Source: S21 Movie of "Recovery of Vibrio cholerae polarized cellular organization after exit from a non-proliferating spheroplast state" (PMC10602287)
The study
The authors use L-arabinose to turn rod-shaped V. cholerae into non-proliferating, wall-deficient spherical cells (spheroplasts), remove the L-arabinose, and film single cells live to follow cell shape, cell-wall synthesis, division proteins and chromosomes.

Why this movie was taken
It is one of a set following fluorescently tagged cell division proteins after L-arabinose removal. FtsK is a DNA pump anchored to the division machinery. Strain EGV34 (N16961 derivative) carries a fully functional FtsK-YGFP fusion in place of the native ftsK gene. Cells are on an M9 minimal medium agarose pad at 30°C without L-arabinose. Panels, left to right: bright-field (reconstructed from a 32-image stack), FtsK-YGFP fluorescence (green, one focal plane), and what appears to be an overlay with bright-field in blue (the colours are not explained in the caption). One frame every 5 min, 84 frames; no clock or scale bar is visible in the frames supplied.

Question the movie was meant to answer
Where is FtsK-YGFP in the cell over time after L-arabinose removal, and how does its distribution relate to any changes in cell shape?

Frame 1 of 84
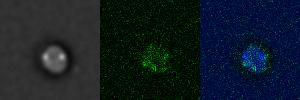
A single V. cholerae cell has lost its rod shape and sits as a nearly round spheroplast, with no long axis or constriction in bright-field. Normally the peptidoglycan wall holds this bacterium as a curved rod against turgor. At division, FtsZ polymers assemble at midcell and recruit the other division proteins, including the enzymes that build the septal wall. FtsK links this machinery to the chromosomes: its N-terminal domain spans the inner membrane, while its C-terminal motor forms hexamers that pump DNA and help the XerCD recombinases separate the termini of the two chromosomes. The FtsK-YGFP fusion replaces native FtsK, so its signal should report where the cell's functional FtsK is.

L-arabinose has been removed, and the movie tests whether the cell can rebuild a shape, and whether FtsK gathers at a defined division site before, during or after that.

For now FtsK has no single division site. Its signal is weak and patchy over the cell, with brighter clusters along part of the edge and no band across the middle. That fits a membrane protein dispersed in the envelope, perhaps in small assemblies, though with one noisy focal plane I cannot tell real clusters from noise, or exclude a ring lying out of focus.

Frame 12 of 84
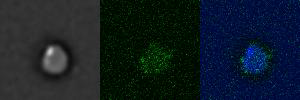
FtsK gathers for a time at one side of the spheroplast, but it has not settled into a stable division site. From 10 to 40 min a bright FtsK-YGFP cluster stays on the same flank in every frame while the rest of the cell stays dim. This persistence suggests that at least this edge cluster from the first frame was real rather than noise. By 55 min the signal is mostly diffuse, with only a faint focus, about half as bright, left on that flank. FtsK may have assembled with other division proteins on that stretch of membrane and then largely dispersed. The whole cell also dimmed at 45 min and then recovered, as a focus shift would cause, and slow bleaching could explain part of the later loss.

The cell remains a single body without constriction, though it is now slightly tapered at one end. The two bright spots in bright-field have given way to one near that end; what they are is unclear. The FtsK cluster lay beside this end rather than at its tip, so nothing yet links it to the shape change.

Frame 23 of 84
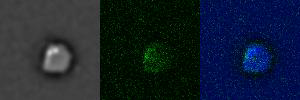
The spheroplast is now losing its rounded outline as it grows, while FtsK-YGFP shifts from a small focus to a broader enrichment along one flank. Flat facets and a corner appear first, by 75-80 min, on the side away from FtsK's main focus, where its signal is weak. The focus on the other flank is clearest at 80 min; that flank straightens from about 95 min, and by 110 min the cell has straight sides and distinct corners, with FtsK enriched along the straightened side.

A fluid membrane under turgor tends to round up, so lasting corners suggest the envelope now resists deformation unevenly. Rebuilt peptidoglycan, laid down in patches, is a likely cause, but wall synthesis is not labelled here. Turgor loss is less likely, because the cell's projected area has increased by nearly a fifth since the first frame. The FtsK focus preceded straightening on its own flank, consistent with division proteins directing local wall synthesis, but the earlier facets elsewhere show that the cell can become angular without a strong FtsK cluster nearby. There is still no clear FtsK band across the cell, constriction or rod axis.

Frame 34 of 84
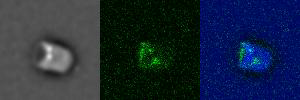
The cell is becoming polarised: its FtsK-rich flank indents while the body lengthens away from it. FtsK-YGFP brightens along that flank by 120 min; an indentation appears there at 125-130 min and deepens into one concavity between sharp corners by 155-165 min, leaving nearly parallel sides and a rounded opposite end. The FtsK signal, patchier around 130-140 min, resolves by 145-155 min into an edge band and a separate cluster deeper in the cell. These clusters are now brighter, so bleaching alone does not govern the pattern.

In other recoveries from this study with a labelled periplasm, a very similar dark notch is filled by periplasm that the growing cytoplasm wraps around. The dark zone here is therefore probably a pocket of enlarged periplasm bounded by outer membrane, though nothing labels it in this movie. The FtsK band lies across its mouth, and could be the advancing rim of inner membrane seen side-on. Collapse after turgor loss fits less well, since projected area is still rising. The deeper cluster may mark membrane above or below the focal plane. FtsK forms no single band across the cell, and the indentation is one-sided, so I would not call it division.

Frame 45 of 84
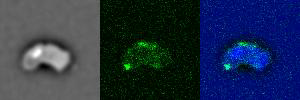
The spheroplast is becoming a longer, narrower, sharply bent cell as its growing end closes over the dark pocket, and FtsK-YGFP is splitting between one tip and the convex side. A rim bounds the pocket by 190-195 min; the pocket then loses contrast and is gone by 220 min. In other recoveries from this study, periplasm is engulfed in this way and then pushed back out around the tip, so engulfed periplasm is the likeliest identity here too. Elongation with narrowing favours renewed wall-guided growth over collapse, though wall synthesis remains unlabelled.

The FtsK band spans the mouth of the pocket to 185 min, moves outward with the growing end, and shortens to about half its length by 215 min, becoming a compact tip focus as the pocket disappears. FtsK may therefore mark the closing rim of inner membrane; whether it helps closure cannot be told. By 200 min a second cluster appears on the convex side, with a weaker one nearer the deepening concavity. These two could be opposite sides of a ring, but the weaker one fades while the convex cluster spreads. FtsK still marks no stable band across the cell body, and the one-sided concavity looks like bending, not division.

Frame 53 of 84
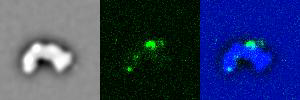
FtsK is gathering from a broad arc on the outer bend into one compact assembly there, its strongest concentration so far. The condensation is quick: the arc is still spread at 225 min, but by 230 min a bright cluster has formed, and it stays in place through 260 min. Signal elsewhere in the cell falls at the same time, so FtsK is probably being recruited from the surrounding membrane and held by division proteins such as FtsZ. A focus shift could exaggerate the change, but not easily explain its persistence. The older tip focus weakens, and a faint spot appears along the same arm from about 240-245 min.

The cell gains little projected area, while its arms narrow and the concavity deepens. The cluster lies on one side, with no lasting partner across the bend and no matching constriction. It could be part of a ring or a partial arc, so an active division site remains unproven. The bright-field brightening includes the background, so I would not read it as denser cytoplasm.

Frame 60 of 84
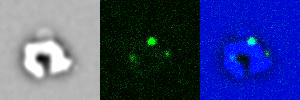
The cell wraps further around its concavity and puts out a faint bleb where FtsK is most concentrated, so this stretch of envelope may be locally weak. A small nub appears at 270 min, beside the FtsK-YGFP cluster, and is a rounded swelling by 280 min that keeps enlarging to 295 min. Its low contrast and lack of clear FtsK suggest mostly fluid bounded by outer membrane. In another recovery from this study, a very similar late bleb was filled with labelled periplasm and contained no cytoplasm, so this one is probably periplasm escaping under the outer membrane, perhaps the same periplasm that was engulfed earlier. Why it emerges beside FtsK is unknown.

FtsK tightens into one rounded focus at the bleb's edge, while the old tip focus fades by about 285 min. A weaker focus forms midway along that arm from about 285 min, and a small spot on the opposite arm at 295 min needs confirmation. The arms look thicker, partly from saturated bright-field, but the inward hooking of one arm is real reshaping. Still no constriction follows the main FtsK focus, so stable assembly has not yet produced division.

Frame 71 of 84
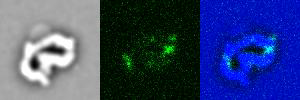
The cell refolds quickly and starts to build its first clear septum, as FtsK-YGFP forms a band across one limb. The arm tips close on each other by about 305 min, then between 320 and 330 min one arm swings under the body, leaving a hairpin-like cell around a narrow gap. Such a fast change is probably mechanical, perhaps elongating arms pressing together until one slipped, with slower growth behind it.

The main FtsK focus stays on the outer bend and ends at the new sharp corner. Beside it, a weak inner spot at 320-325 min becomes two spots on opposite sides of the limb at 330 min and a continuous band across its width by 335-340 min, as a ring seen edge-on would. A slight bright-field dip appears at this band by 340 min and deepens by 350 min, so a septum is probably forming. The older corner focus fades meanwhile, with no cut at its own position. A focus on the other arm persists and becomes a short streak, perhaps a second assembly, and a weak spot rides on the swinging arm until 345 min.

The bleb stays behind and grows little, weakening my link between it and FtsK.

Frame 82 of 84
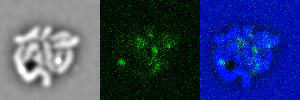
The reshaped cell is now dividing into several narrow, rod-like or curved cells, and FtsK marks most of the cuts beforehand. The limb carrying the FtsK band shows a pale septum that sharpens to 365 min; it splits there by 370 min and the band disperses. The left-arm streak resolves into two foci by 355 min: a pinch appears at the upper one by 360-365 min as its signal fades, and the rod above swings free at 395 min, while the lower focus persists with no visible cut. A focus on the outer bend at 360 min sits at a sharp fold by 370 min, whose two sides later part. Others precede gaps in the inner arm (370 min), the upper arm (390-395 min) and the lower bend (400-405 min). FtsK thus gathers before separation and mostly leaves afterwards, as expected of a reused division machinery. In normal V. cholerae, FtsK likewise reaches midcell late, shortly before constriction (PMC5353653).

The jumps at 365-370 and 390-395 min suggest that growth pressure drives cells apart once septa weaken. The bleb vanishes abruptly between 370 and 375 min. On the far side of the group, a bright round body appears by 380 min at the newly cut end, with FtsK between it and the rod; it may be a minicell or a cell seen end-on.

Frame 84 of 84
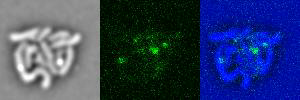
The daughter cells keep growing and pushing apart, while FtsK-YGFP stays at sites that have not yet divided. Little moves from 405 to 410 min; by 415 min the outer rods have shifted outward and the inner arm has grown or been pushed into the dark gap, nearly closing it. This stepwise motion again suggests that pressure builds up and then releases.

One focus lies near the middle of a rod-like cell, the expected division position in a normal *V. cholerae*. The central focus strengthens, but cells abut there, so I cannot assign it to one. The lower-bend signal fades after its gap opened, consistent with FtsK leaving a finished site, though a focus change could contribute. The left-arm focus persists beside a compact bright spot in bright-field, still without a visible cut.

Overall, reshaping began while FtsK was scattered in changing patches; lasting foci came later, and several preceded separation. Recovery has thus produced multiple cells, some still bent, though one cell's history cannot show that FtsK directs the reshaping.

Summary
A wall-deficient *V. cholerae* spheroplast regains elongated growth and then divides, although it never re-forms a single rod first. Normally the peptidoglycan wall sets cell shape, and division proteins, including the DNA pump FtsK, assemble where the cell will split. Times run from the first frame.

FtsK-YGFP starts weak and patchy in a round cell and clusters at one edge from 10 to 40 min. Facets appear from about 75 min, first on the opposite side, and the cell is angular by 110 min. The FtsK-rich flank indents from 125-130 min, closes over a dark pocket that is probably periplasm, and by 220 min the cell is long and bent, probably as wall-guided growth resumes. FtsK condenses on the outer bend by 230 min and stays there without constriction. After an abrupt refolding, a new FtsK band crosses one limb at 330-340 min, a septum becomes visible there, and the limb splits by 370 min. More separations follow, and by 415 min several narrow cells, some still bent, push against one another while FtsK remains at other sites.

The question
The movie largely answers this for one cell. FtsK-YGFP goes from scattered patches (frame 1), through enrichment on one flank (frame 23) and across the mouth of the pocket (frames 34-38), to a strong focus on the outer bend (frame 53), then to a band across one limb (frames 67-74) and multiple sites (frames 71 and 84). Reshaping begins before any lasting focus forms, and away from the main cluster, so stable FtsK assembly is not needed to start it. Later FtsK sites precede most separations between frames 73 and 82, and signal then mostly fades there, consistent with FtsK working in division. One focal plane, one cell and no wall label leave open whether FtsK sites direct shape change or follow it.

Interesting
1. Not every FtsK focus becomes a septum. The brightest one lasts from 230 to about 345 min and fades with no cut at its own position, whereas the band beside it goes from first clear appearance to a split in about 40 min. The early focus may lack a complete ring or late division proteins; that is a guess. Imaging FtsK with FtsZ, a fluorescent D-amino acid and chromosome-terminus markers in many cells would test this.

2. The dark pocket is closed over by 190-195 min and vanishes by 220 min, while the FtsK band across its mouth shortens to a compact focus. Similar pockets in the study's periplasm-labelled recoveries contain periplasm, so I am fairly confident of its identity; a role for FtsK in closing it is a guess. Inner-membrane and periplasmic markers with FtsK, imaged in three dimensions, would test it.

3. A bleb appears beside the FtsK focus at 270 min, stays behind when the cell refolds, and vanishes abruptly between 370 and 375 min, perhaps by bursting. A similar bleb in a labelled recovery held periplasm, so this may be how the cell sheds the excess; its link to FtsK is weak. A periplasmic marker in this strain, and scoring bleb positions across cells, would test both.

